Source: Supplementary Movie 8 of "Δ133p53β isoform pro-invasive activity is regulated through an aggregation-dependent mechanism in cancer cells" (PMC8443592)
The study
The authors express the short p53 isoform Δ133p53β in cultured human cancer cells, alone or with binding partners such as p63 isoforms, and examine the protein's state in the cell and how the cells behave.

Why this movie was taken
It is one of a set of six on MCF-7 human breast cancer cells (mock, each protein alone, and combinations). Here the cells were transfected to co-express wild-type Δ133p53β tagged with EGFP, and ΔNp63α. Grey is DIC (transmitted light) and shows all cells; green is taken to be EGFP-Δ133p53β, so it marks cells expressing that protein. No colour is stated for ΔNp63α. Single panel, 100 frames. The movie is described as covering 4 to 20 h after transfection; the methods give one image every 10 min. No clock or scale bar is visible in the first and last frames.

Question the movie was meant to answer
What do MCF-7 cells expressing both proteins look like over time, in shape, contacts with neighbours and movement, and where is the green signal?

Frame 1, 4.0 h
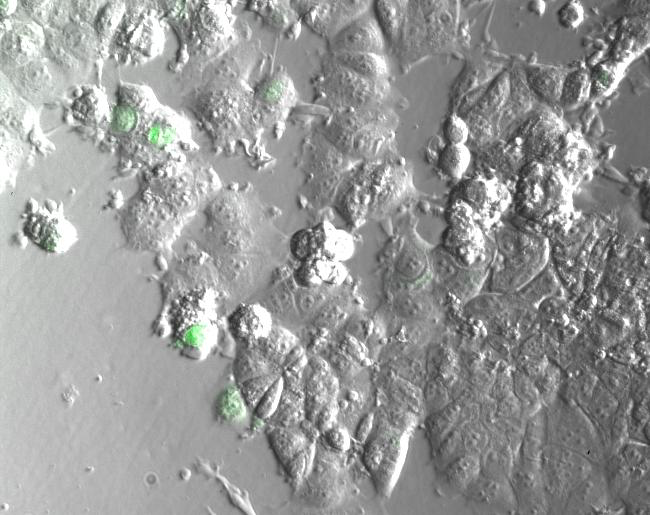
MCF-7 cells are luminal breast cancer cells that keep an epithelial habit: cadherin-based junctions hold them in flat islands, and they usually migrate little as single cells. Most of the cells here fit that, spread side by side with visible nuclei and nucleoli, and with cell-free substrate beyond the island edge. Δ133p53β lacks p53's transactivation domains and the start of its DNA-binding domain, so it may fold poorly and act mainly through partners. ΔNp63α, a related p53-family protein, is a candidate partner. The experiment asks whether co-expressing them changes where Δ133p53β sits and whether cells loosen, move or die.

At 4 h, expression has probably only begun: a small minority of cells show EGFP-Δ133p53β, at uneven levels, as expected from transient transfection. In several cells near the island margin the signal fills a compact, nucleus-sized area, suggesting nuclear protein, whereas one flat cell carries a faint patch beside its nucleus, probably cytoplasmic. ΔNp63α is not visible, so co-expression in any cell is assumed.

Many cells, with and without detectable EGFP, are already rounded, rough-surfaced or clustered on the sheet. Transfection stress, death or poor attachment could explain this, so rounding alone cannot yet be attributed to Δ133p53β.

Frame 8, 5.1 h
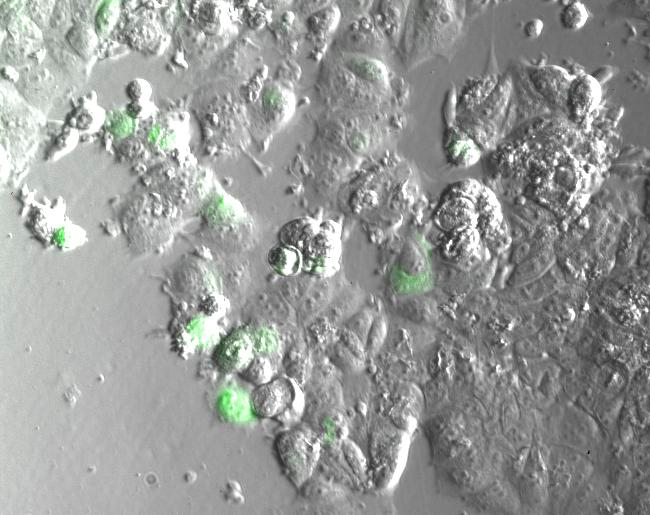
The transfected cells are now building up EGFP-Δ133p53β: already positive cells brighten, and new ones cross detection, including rounded cells at the island margin and a flat cell behind it. Protein synthesis is probably still outpacing turnover.

The flat cell with the faint patch now clearly holds the protein in its cytoplasm, as a strengthening crescent around a dark nucleus, which supports the earlier reading. Signal elsewhere still fills nucleus-sized areas, so neighbours differ in where they keep it. Δ133p53β retains p53's main nuclear import signal, so nuclear exclusion suggests that the signal is masked or the protein is held in the cytosol, perhaps by misfolding or clustering. ΔNp63α dose may also differ, unseen.

Rounded cells bleb and reshape within 10-20 min, showing active cortical contractility, and one became EGFP-positive only after it had rounded. The flat islands largely hold their contacts, so there is no general scattering yet.

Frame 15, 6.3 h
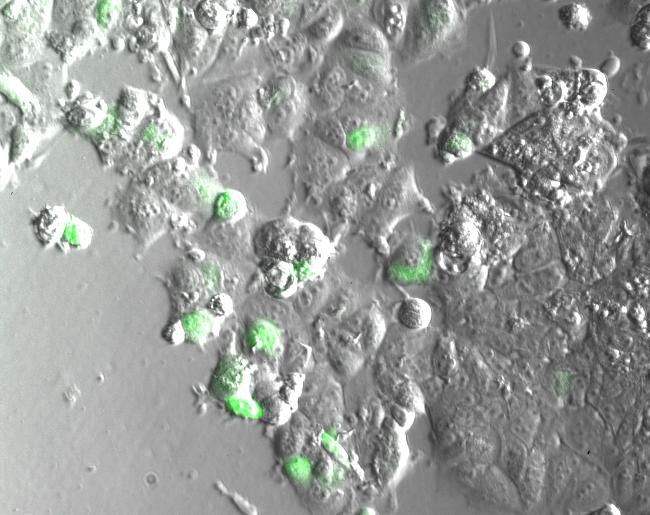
Transfected cells keep accumulating EGFP-Δ133p53β, and more cross detection. A cell in the lower island goes from barely visible to bright, a flat cell in the upper island fills a compact, probably nuclear area, and a faint cell appears deep in the right-hand sheet. The cytoplasmic crescent cell still has a dark nucleus after more than an hour of brightening, so exclusion there is stable and added protein has not visibly pushed it into the nucleus.

Rounding has more than one cause. Just beside the crescent cell, an EGFP-negative flat cell thickens, then within about 40 min becomes a smooth sphere tethered by a thin retraction fibre. Lack of blebs suggests mitotic entry, though division is not yet seen. At the margin, one EGFP-positive cell also rounds, while a smooth EGFP-negative cell turns irregular and blebby, perhaps dying. Because negative cells do both, Δ133p53β is not required for either. The islands stay joined.

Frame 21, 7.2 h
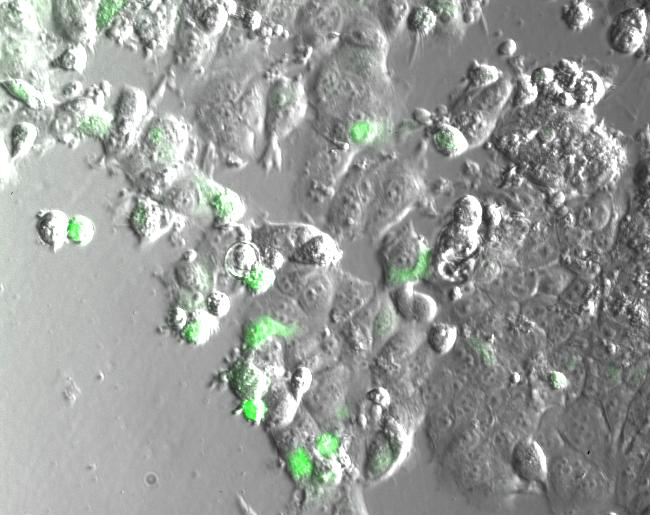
The EGFP-negative sphere beside the crescent cell was mitotic, as suspected: it splits into two round daughters by 6.9 h, and by 7.2 h they are starting to flatten. Restored adhesion and falling cortical tension probably drive that re-spreading. At least some of these MCF-7 cells are therefore still cycling after transfection.

EGFP-Δ133p53β keeps appearing in new cells, including a faint, nucleus-sized oval in a flat cell below the daughters. The crescent cell still excludes it. In the bright cell at the island's left margin, a tapered process grows inward over about 30 min and the signal extends into it, so this cell holds protein in its cytoplasm. It is reshaping actively but has not left its neighbours. In the right-hand sheet, the faint positive cell now appears compact and bright, so rounding may concentrate its signal.

In the central cluster, an EGFP-negative cell swells into a clear balloon around a dense core, probably lytic death, so Δ133p53β at detectable levels is not needed for that either.

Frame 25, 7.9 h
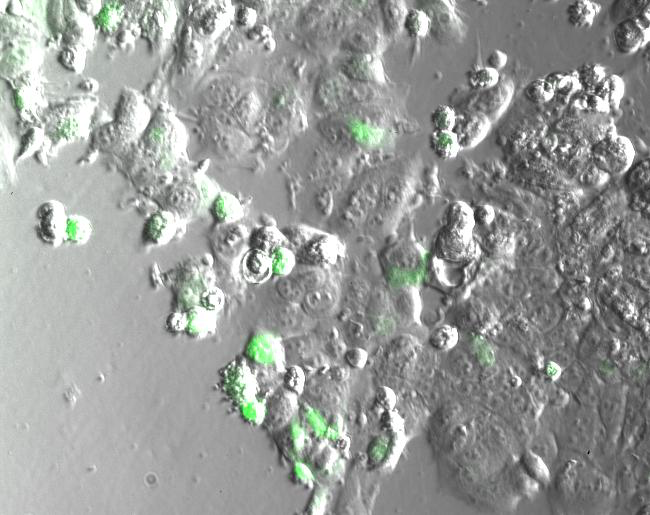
The brightest EGFP-Δ133p53β cells are reshaping without clearly migrating away. The left-margin cell pulls in its tapered process between 7.4 and 7.7 h, leaving a thin fibre, and rounds up, so the process was exploratory or a last attachment, not the start of migration. At the island's lower tip, two compact signal areas become elongated, irregular patches, probably as positive cells deform around each other.

In the upper island, the compact signal broadens into an irregular patch, which weakens my nuclear reading: at least some protein there is probably cytoplasmic. The crescent cell still excludes it from the nucleus.

Cycling continues in EGFP-negative cells. One in the right-hand sheet rounds by 7.4-7.6 h, divides by 7.7 h and is flattening by 7.9 h; the earlier daughters have nearly re-spread.

The balloon around a dense core persists, and a clear cavity opens in the clump beside the crescent cell. Lytic swelling fits, but MCF-7 cells are known for entosis, so an engulfed cell in a vacuole is possible.

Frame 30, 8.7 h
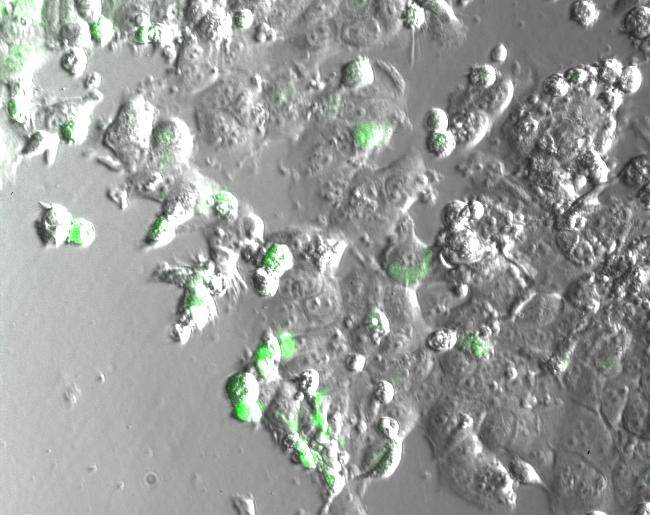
Contraction now outweighs spreading in many EGFP-Δ133p53β cells. At the left margin, positive cells pull inward and leave spiky retraction fibres. At the lower tip, the patches narrow into bright strands, suggesting that cytoplasm is being drawn out along remaining attachments. The flat cell with the faint oval below the earlier daughters shrinks into a refractile, brighter body by 8.5-8.7 h, so some brightening is probably concentration rather than synthesis. EGFP-negative cells in the lower right sheet also thicken and pull in, so contraction is not specific to Δ133p53β. The crescent cell stays flat, its nucleus still dark.

A bright margin sphere becomes two adjoining bodies between 8.2 and 8.4 h. Division is possible, but no clear mitotic stage is visible, and a large bleb or two overlapping cells would also fit.

Beside the crescent cell, a round cell settles into the cavity by 8.0 h and stays partly encircled through 8.5 h, which favours cell-in-cell engulfment. By 8.7 h the cavity has narrowed and the clump roughens, so completed entosis is unproven. The balloon in the central cluster has also gone.

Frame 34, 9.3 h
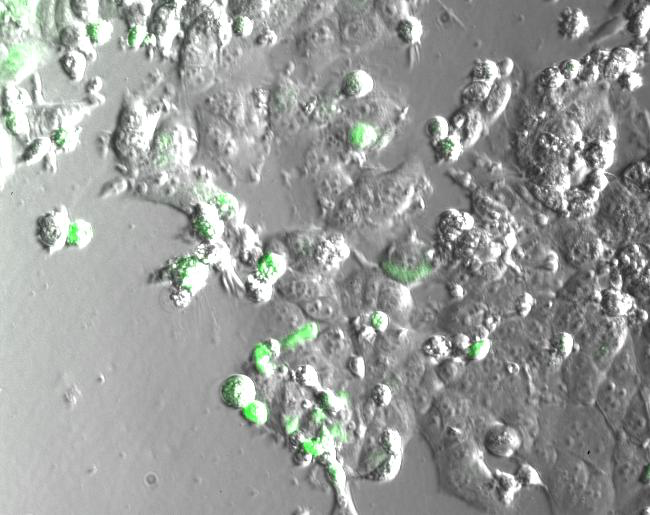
EGFP-Δ133p53β cells continue to diverge: most stay contracted, but one moves. At the island margin, the two positive bodies that came from one rounded cell part by 9.0 h. The inner one stretches into a rod pointing into the island by 9.3 h, while the outer stays contracted. This is local loss of contact with elongation over or between neighbours, not escape to free substrate. The two share the EGFP about equally, so division of a positive cell remains possible, but neither flattens like an ordinary daughter, and two overlapping cells or a pinched-off part would also fit. The upper-island patch and the positive cell in the right-hand sheet become compact, probably by rounding. The crescent cell still has a dark nucleus.

At the left margin, a thin, clear dome surrounds the tip of a contracted positive cell from 8.8 h, perhaps a membrane balloon of early lysis.

Beside the crescent cell, the clump turns granular and its cavity disappears, weakening my entosis reading in favour of death. In the lower right sheet, an EGFP-negative cell rounds smoothly from 8.8 h, probably entering mitosis, with no division yet.

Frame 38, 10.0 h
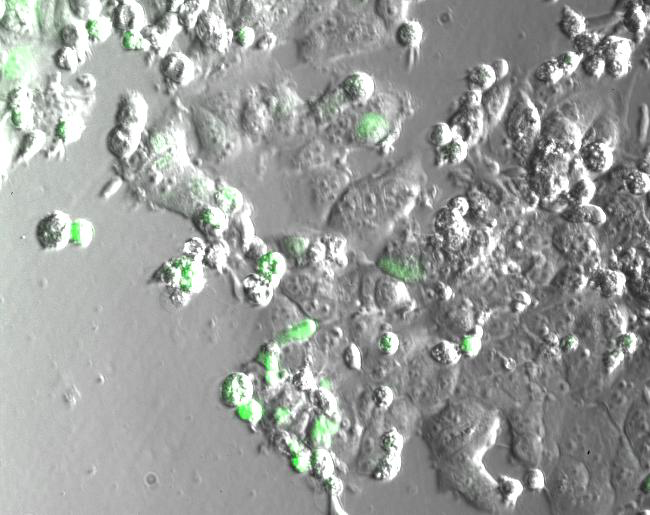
Rounding now runs in both directions. In the upper island, the EGFP-Δ133p53β patch broadens from a compact blob into a dimmer, nucleus-sized disc within a flat cell. The cell has probably re-spread, so its earlier compaction was not terminal, and a nuclear pool is plausible again. In the crescent cell the nucleus still lacks signal.

A flat cell beside the central cluster shows a new faint patch. Deep in the right-hand sheet, an already faint patch gives way to rounded, brighter bodies by 9.7-10.0 h, so concentration by rounding probably contributes to that brightening. The rod-shaped cell hardly advances, so its elongation has not become sustained migration. At the left margin, positive cells draw in most of their spiky retraction fibres and become compact.

The suspected mitotic cell in the lower right sheet does divide: its sphere becomes two bodies by 9.7 h, and both flatten by 10.0 h, one against the island edge and one across the gap. EGFP-negative cells are therefore still cycling. Elsewhere cohesion falls: the granular ring-like clump at upper right breaks into separate rounded and elongated bodies, probably by contraction, death or both.

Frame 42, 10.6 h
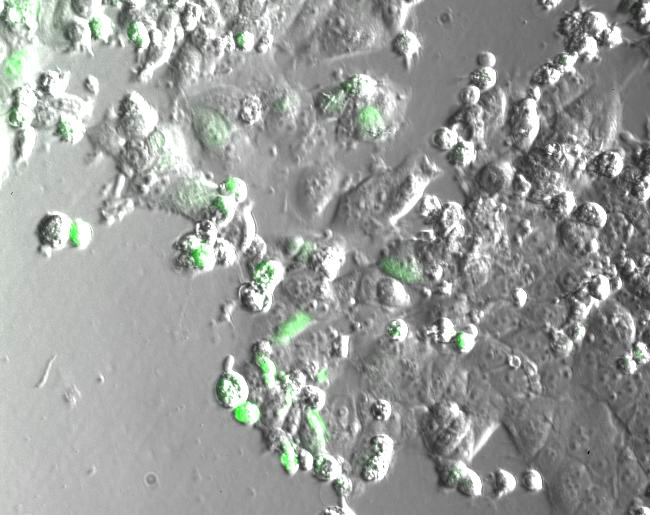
EGFP-Δ133p53β continues to reach detectable levels in well-spread cells, so its appearance does not require rounding. In the upper island, a flat, barely positive cell brightens from 10.1 h and fills a nucleus-sized oval by 10.6 h, probably nuclear. Its neighbour keeps its disc, while the crescent cell keeps its dark nucleus. This difference may reflect partner dose or protein folding, neither of which is visible.

Positive cells still move little independently. The rod-shaped cell broadens and dims slightly in place, suggesting spreading. A left-margin cluster is drawn toward the island, probably by contraction along its remaining attachments. At the lower tip, a broad patch narrows into a strand again.

The strongest contraction is at the edge of the lower right sheet. A flat region holds its shape until 10.3 h, then quickly pulls back, exposing substrate; its outermost part rounds into two bright bodies by 10.6 h. Faint EGFP becomes detectable there as it thickens, so this part is probably weakly expressing and partly concentrated by rounding. The central clump beside the crescent cell spreads into lower, granular material, favouring disintegration over completed entosis.

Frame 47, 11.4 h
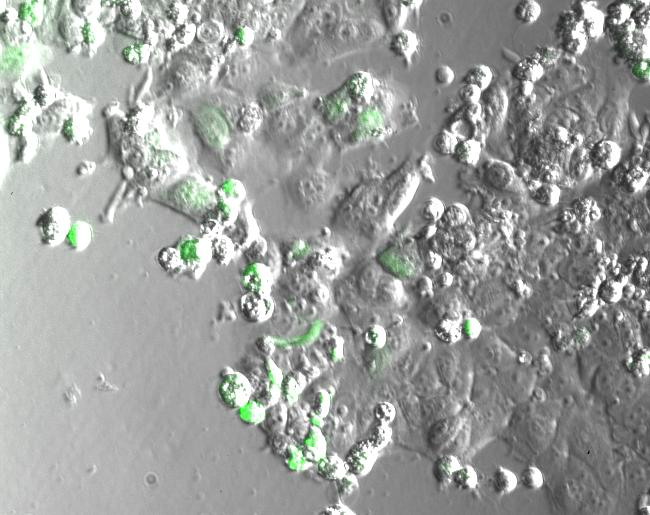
Positive cells still deform in place rather than leave the island. The rod-shaped EGFP-Δ133p53β cell thins from 10.9 h, bends by 11.1 h and becomes a curved strand by 11.4 h, so my spreading reading was wrong; it is probably squeezing between neighbours or being pulled by them. At the lower tip, a bright strand shortens into compact bodies. In the upper island, a margin cluster contracts into a star shape with long trailing processes.

Expression continues in attached cells: a faint patch emerges in a flat cell below the crescent cell, and a broad flat margin cell brightens.

Among cells without clear EGFP, fates split. In the right-hand sheet, a smooth sphere with a tapered attachment turns into a grape-like cluster of blebs between 11.1 and 11.3 h, probably apoptosis. Above it, a refractile elongated cell abruptly becomes low and granular by 10.9 h, through lysis or re-spreading. In the lower right sheet, the contracted EGFP-negative cells spread again across the gap by 11.1-11.4 h, so their retraction was reversible. The two faintly positive bodies at their edge stay round and start to separate, so recovery is not shared by every contracted cell.

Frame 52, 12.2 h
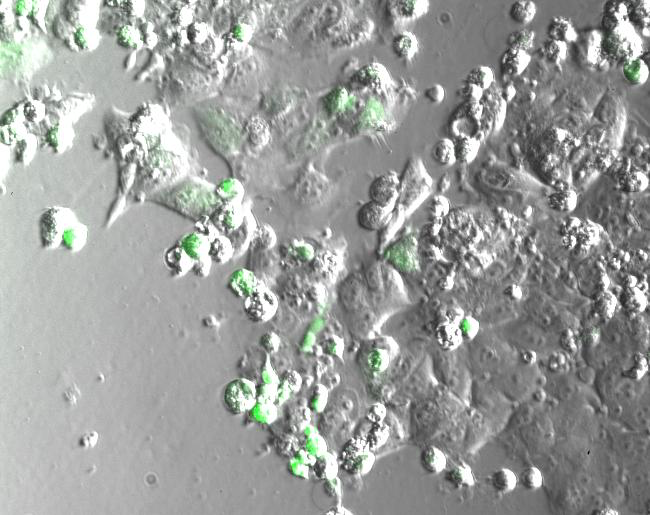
The cells' main response is still contraction in place, with little migration. The rod-shaped EGFP-Δ133p53β cell loses its outer tail from 11.6 h, shortens and swings upright, then shows two segments by 12.1 h. This is probably recoil after an attachment released, followed by constriction or fragmentation, so sustained crawling is unlikely.

In the upper island, the positive oval spreads into a larger, tapering, angular area. That weakens my nuclear reading: this cell probably holds protein in its cytoplasm too. The crescent cell also becomes angular and its dark nucleus is harder to resolve, which could reflect thickening rather than nuclear entry. A faint patch near the central cluster becomes compact and bright, probably partly by concentration.

Between them, a flat EGFP-negative patch contracts into two round bodies by 12.1 h. Nucleolus-like spots were still visible there at 11.6-11.8 h and no single mitotic sphere intervened, so two cells pulling apart is likelier than division. Mitosis is more plausible in the right-hand sheet, where a flat EGFP-negative cell is a smooth sphere at 11.6-11.8 h and flat again by 12.1 h, although daughters are unresolved. The grape-like cell keeps reshaping its blebs, so its cortex is still active.

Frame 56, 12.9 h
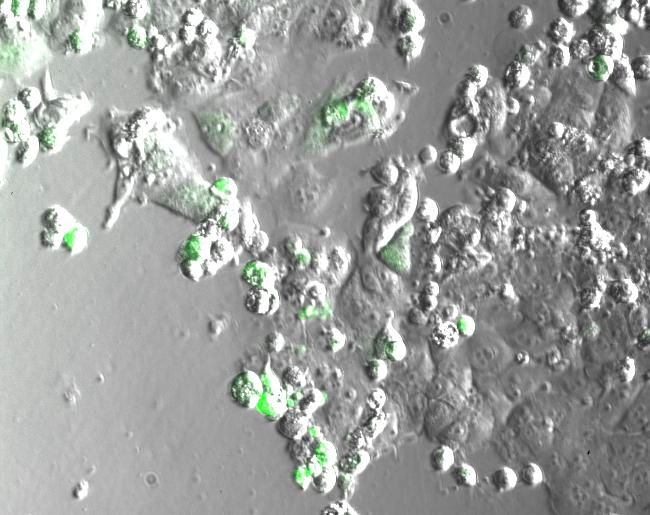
Cells continue to contract and re-spread in place, with little sustained migration. The rod-shaped EGFP-Δ133p53β cell collapses from its upright form by 12.4-12.6 h, leaving a dimmer, granular patch and a separate speck. Fragmentation is now more likely than squeezing between neighbours, though a thinner, re-spread cell could also look dim.

In the upper island, the two positive patches gather around a thickened clump and form a granular arch by 12.7-12.9 h. This suggests cytoplasmic protein pulled around a signal-free core. Below the crescent cell, the flat, faintly positive cell thickens against the round positive body beside it, and by 12.9 h the two form a teardrop, probably drawn out along a remaining attachment. A rounded positive cell in the right-hand sheet shifts about one diameter and shows a dark centre, perhaps a nucleus or vacuole; it may be carried passively.

Next to the crescent cell, the EGFP-negative flat neighbour re-covers exposed substrate, so its retraction was reversible. The clump beside the crescent cell re-forms raised lobes, so my disintegration reading was too strong: some of its cells are probably alive.

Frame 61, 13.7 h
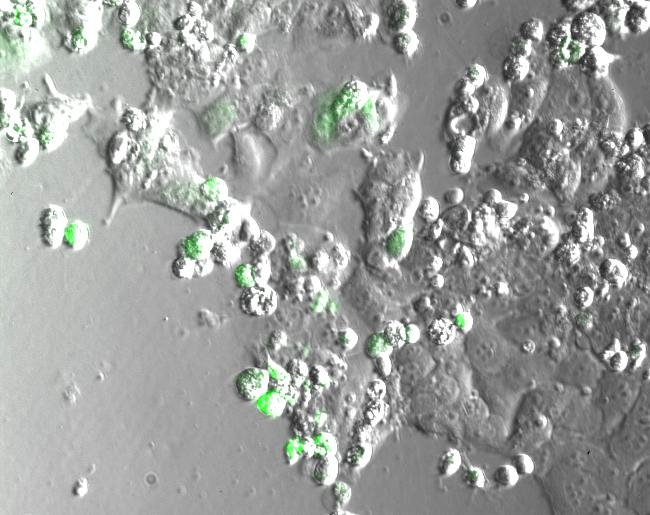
Most of the cells still contract and re-spread without leaving their neighbours. The lobed clump above the angular EGFP-Δ133p53β cell narrows into a smooth ridge by 13.2 h, then spreads by 13.5-13.7 h into a broad granular body with spiky corners. Such rapid recovery of spreading supports living, adherent cells in it. The angular cell beside it meanwhile shortens into a compact oval, and its signal looks stronger, probably because its cytoplasm is thicker rather than because protein has entered the nucleus.

The teardrop-shaped positive cell rounds by 13.5 h, so its process was not the start of migration. In the upper island, the arch still curves around its signal-free core, which now shows nucleolus-like spots and is probably a nucleus. The rounded positive cell in the right-hand sheet becomes an elliptical ring at 13.4 h and shifts within its cluster; its centre cannot be assigned to nucleus or vacuole, partly because bright transmitted light hides signal in refractile spots.

EGFP-negative cells are still cycling: in the lower right sheet one rounds smoothly from about 13.1 h, becomes two bodies at 13.5 h and is flat again by 13.7 h. At that sheet's edge, a flat cell thickens and draws back.

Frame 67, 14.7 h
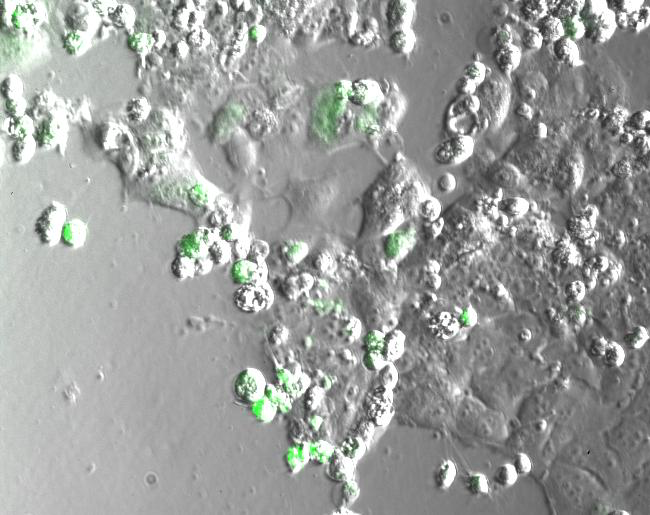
Contraction and re-spreading still reshape the attached cells, and tension probably passes through their connections. The granular body beside the crescent EGFP-Δ133p53β cell pulls in from a long oval to a triangle. From 14.3 h a thin strand joins its tip to the arch-bearing cells, perhaps a retraction fibre or new process. The crescent cell broadens again with little net movement, so its compaction was also reversible.

Below the upper island, the flat EGFP-negative cell that had re-covered substrate pulls back from about 14.0-14.2 h and becomes stellate, so its retraction recurs. The left-margin clump keeps its long trailing spike until 14.5 h, then loses it by 14.7 h. Near the lower tip, cells draw into a taut cord by 14.0 h that later becomes beaded.

The arch's left limb spreads and still skirts a signal-free core, consistent with cytoplasmic protein. Granular remains of the rod-shaped cell stay dim, favouring fragmentation over recovery. EGFP-negative clumps in the right-hand sheet keep roughening and flattening, which could be death or re-spreading.

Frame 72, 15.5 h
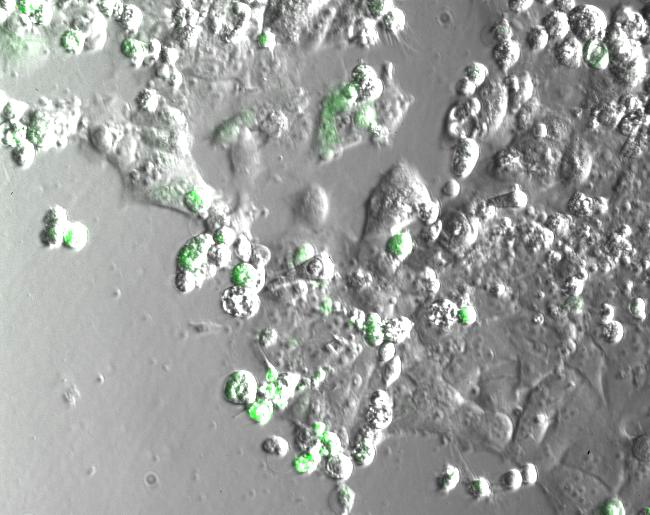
Contraction now reaches cells that had stayed spread. Below the upper island, the stellate EGFP-negative cell withdraws its sheet-like margins through 15.0 h and becomes a small dome on exposed substrate by 15.2 h; its smooth surface could mean mitotic entry or simple detachment. The granular body beside the crescent cell loses its strand to the arch-bearing cells and rounds off, so that link was more likely a temporary tether than a lasting new process.

The crescent cell again compacts into a brighter oval by 15.0 h, probably concentrating EGFP-Δ133p53β by thickening. The arch's left limb narrows while its signal-free core persists. In the upper right cluster, the ring-like positive cell again shows signal around gaps at 15.2-15.3 h; bright transmitted light hides part of it, so vacuole, nucleus or masking all fit. A positive cell at the lower right edge brightens from 14.8 h, through new expression or entry into view.

At the lower tip, an EGFP-negative round body with a thin, clear dome appears on free substrate at 15.2 h, then advances little, suggesting a dying cell shed rather than one crawling. At the right-hand sheet's edge, an EGFP-negative cell rounds smoothly at 15.2-15.5 h, possibly entering mitosis.

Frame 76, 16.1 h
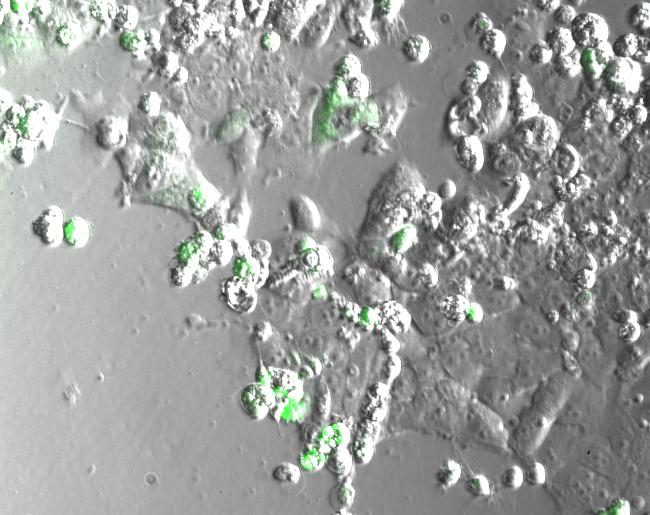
Contraction and loss of contact now spread further among cells without clear EGFP. In the right-hand sheet, two low, granular cells thicken from 15.8 h and acquire sharp, raised outlines by 16.1 h, probably as cortical tension exceeds adhesion. Nearby, a rod-shaped cell bends and swings upright around its narrow lower end, more like recoil about an anchor than crawling.

Below the upper island, the smooth dome lengthens into a capsule without dividing by 16.1 h, which weakens my mitotic reading. The left-margin clump, which contains EGFP-Δ133p53β cells, pulls away from its neighbours, leaving a taut fibre by 16.1 h. A thin strand between the arch-bearing cells and the granular body reappears at 15.8-16.0 h, then is lost again, consistent with transient tethering.

The arch broadens around its signal-free core, still favouring cytoplasmic protein. In the isolated pair beyond the margin, the positive cell stays round and in place, showing EGFP only on its shaded side, as it has for hours; the other flank is too bright in transmitted light to show EGFP, so this is no evidence of a compartment that excludes the protein.

